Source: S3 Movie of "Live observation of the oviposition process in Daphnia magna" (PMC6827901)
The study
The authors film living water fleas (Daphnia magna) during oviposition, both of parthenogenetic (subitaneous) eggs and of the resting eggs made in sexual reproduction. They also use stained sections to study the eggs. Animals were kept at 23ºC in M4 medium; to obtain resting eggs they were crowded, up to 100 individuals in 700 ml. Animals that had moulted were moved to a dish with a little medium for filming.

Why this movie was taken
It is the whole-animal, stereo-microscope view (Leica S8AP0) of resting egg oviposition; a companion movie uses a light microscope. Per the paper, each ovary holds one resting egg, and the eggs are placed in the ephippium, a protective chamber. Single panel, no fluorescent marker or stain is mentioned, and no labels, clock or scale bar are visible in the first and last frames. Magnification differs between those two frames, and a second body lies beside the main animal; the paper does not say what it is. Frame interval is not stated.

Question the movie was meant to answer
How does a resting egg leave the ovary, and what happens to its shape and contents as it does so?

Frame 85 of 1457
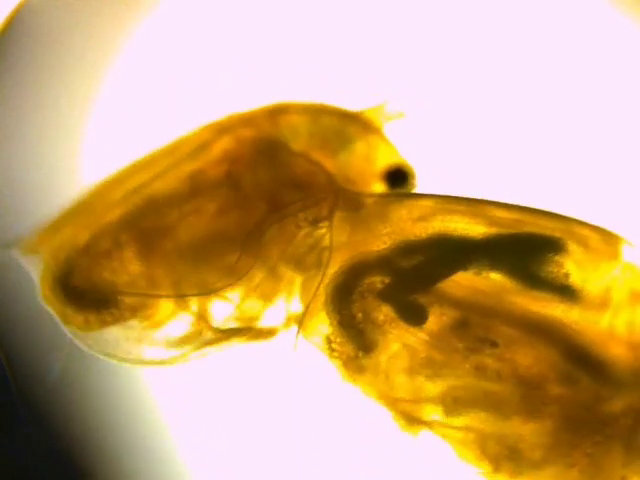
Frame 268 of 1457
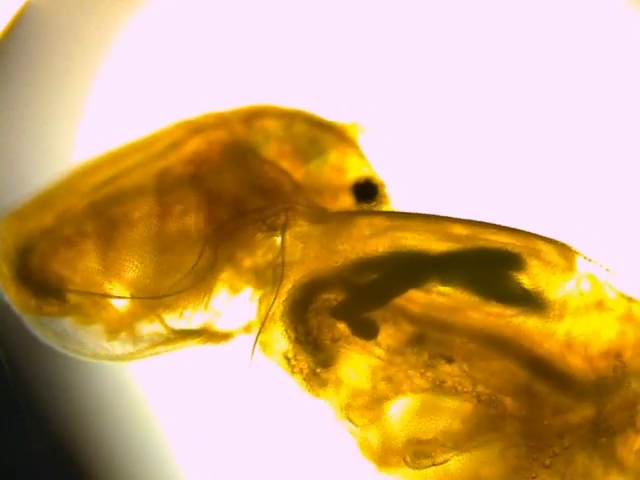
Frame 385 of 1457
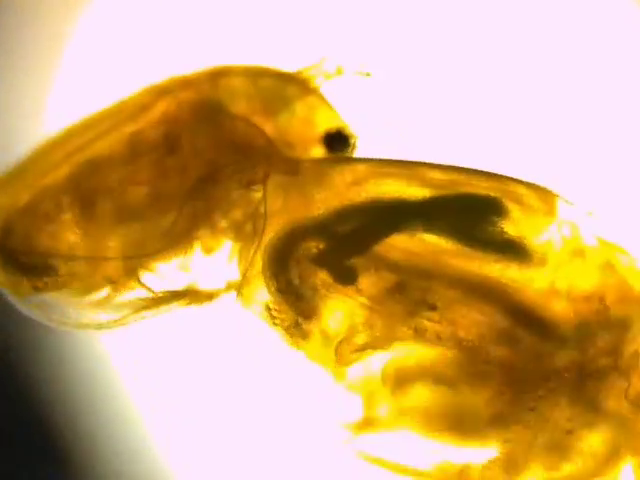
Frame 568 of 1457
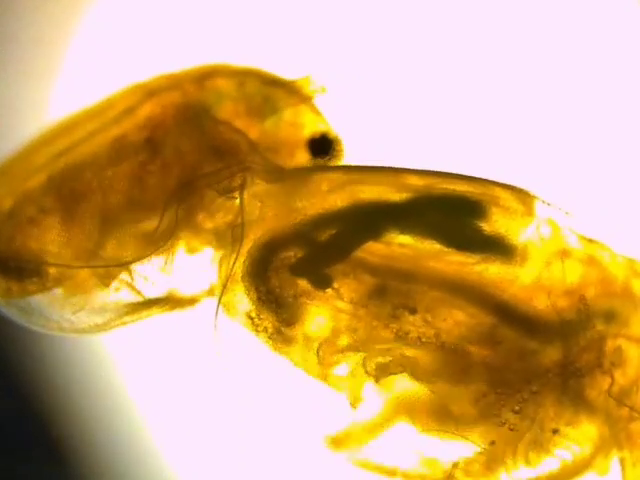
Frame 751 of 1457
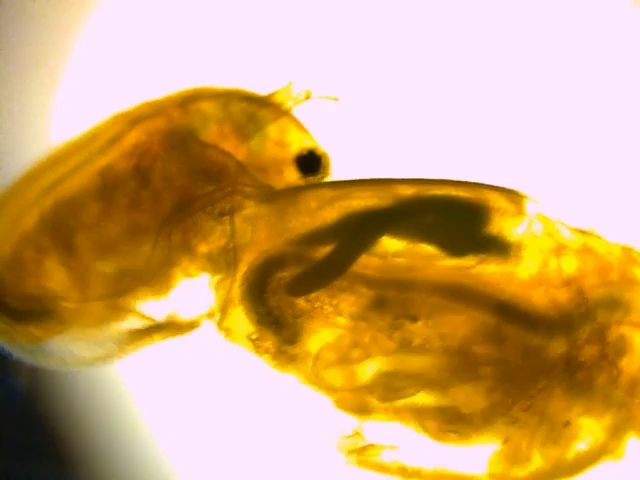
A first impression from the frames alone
The ovary drains slowly through a narrow neck while the egg outside fills at its front. Frames: the rear knob is distinct at 84-125, smaller at 375-458, a stub at 568-624 and gone by 749, leaving a blunt rod. Over the same span the front fork fills and becomes a blunt block. The neck stays narrow and no whole egg is seen squeezing through. Inference: the egg crosses the oviduct as a thin stream of yolk inside one deformable surface, so part of a single cell is in the ovary and part in the brood chamber for a long time. The steady loss, with no visible steps tied to limb beats or male strokes, suggests a sustained drive such as ovary wall tension or body fluid pressure.

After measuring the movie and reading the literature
Water flea's resting egg flows through narrow canal
In both filmed layings of a water flea's resting egg, the part still in the ovary shrinks and vanishes while the part outside extends, which the source paper already shows and describes as egg contents flowing through a narrow canal.

First, what could not be shown. The first reader said that emptying is steady, with no steps tied to limb beats or the male, and inferred a sustained push. I tested the retreat of the knob against limb motion and against male motion and found no link, but the same test missed all six pulse patterns that I planted in the data, so the absence means nothing. A stepped curve even fits slightly better than a smooth one, though focus changes may cause that. The drive is untested, and no membrane is resolved in the canal.

What is seen is solid. In this one laying, the stalked knob at the rear shrinks from about 646 to 282 px between the first bin and the bin ending near frame 760, with a rank correlation with time of -0.94. The front region grows, total dark area stays flat, and the nearby gut bend shows only a weak trend. The knob tip retreats, the last stump goes between frames 727 and 745, and no knob returns in later postures. In the companion close-up, the in-ovary part of the egg retreats to the exit and is gone at frame 27. That is 2 of 2 filmed resting-egg layings. The two parthenogenetic movies show the outside egg growing from a narrow exit, and the authors outline the inside part shrinking.

One part of the reading needs narrowing. The front gains about three times the area that the knob loses, so it does not fill only with what leaves the knob; egg already outside must also move, change outline or overlap differently. Whether the two front lobes are one egg or two is open, although the single egg in the close-up does grow a side lobe.

The source paper already reports the core finding. Figure 3A is this sequence: the knob is labelled oocyte, the neck egg canal, the rod extruded egg, and the knob is present at 30 s and absent at 31 s. The text says resting-egg contents pass through a narrow canal and accumulate outside, and Figure 5 draws the shrinking remnant. Figure 2 sections show only parthenogenetic eggs, and Figure 4 deals with the later envelope. Matching frames to those seconds suggests about 24 frames per second, so the recorded emptying lasts about half a minute; this rate is my inference. The paper calls the flow irregular, and nothing here overturns that.

Searches found no other account of egg passage in Daphnia, and two related papers read in keyword passages did not describe it. What is left as new is one numerical trace. This is the movie's published result.

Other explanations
(1) Roll or defocus hides the knob: about 0.02. Against: stable gut hook, falling tip depth, no return in later postures, the repeat in S4. (2) Drainage in pulses, locked or not to limb beats or male strokes: about 0.35, not excluded. For: a staircase fits better by BIC (8 steps 1652, 6 steps 1665, cubic 1697), and the paper says irregular flow. Against: only that the residual follows focus (r 0.45), so the steps may be false. The lag test is uninformative because it failed its positive control; the noise is 0.49 px against a mean fall of 0.06 px per sampled frame. (3) The front fork is two overlapping eggs: about 0.3. Against: S4's egg grows a side bud in frames 27-30, so two lobes can belong to one egg. (4) The emptying truly speeds up at the end: about 0.4. For: -3.56 px/frame at 700-770 against -0.6 to -1.0 at 115-500. Against: shrinking geometry or the rod changing shape on release can give this in projection.

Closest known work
PMC6827901 (source, opened): same movie, same finding. All that is left as new is a numerical trace of one event; no new biology. PMC4863008 (opened, keyword passages only): D. magna mating and resting-egg hatching; no egg passage found there. PMC3445449 (opened, keyword passages only): D. magna eggs after ovulation and ovary structure; no passage found. Pimpla turionellae eggs deforming in a canal about one third of egg width are known to me only through the source paper's citation; those works were not opened.

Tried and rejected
Lag test of tip retreat against limb and male motion, with focus regressed out: null, but 0 of 6 injected pulse patterns were detected, so not used as evidence. Step versus smooth fits: found 3 and 5 synthetic steps but chose stairs no better than a smooth line for 8 (poly1 1711, stair8 1722); real data slightly favour stairs, confounded by focus. Fixed-threshold early fast fall (85-115): not robust. S4 egg area: unstable from frame to frame, not used; only the remnant tip used. S1 dark area in the exit region rises gradually to about frame 2490, not a clean flux measure. Six literature searches found no other account of egg passage in Daphnia.

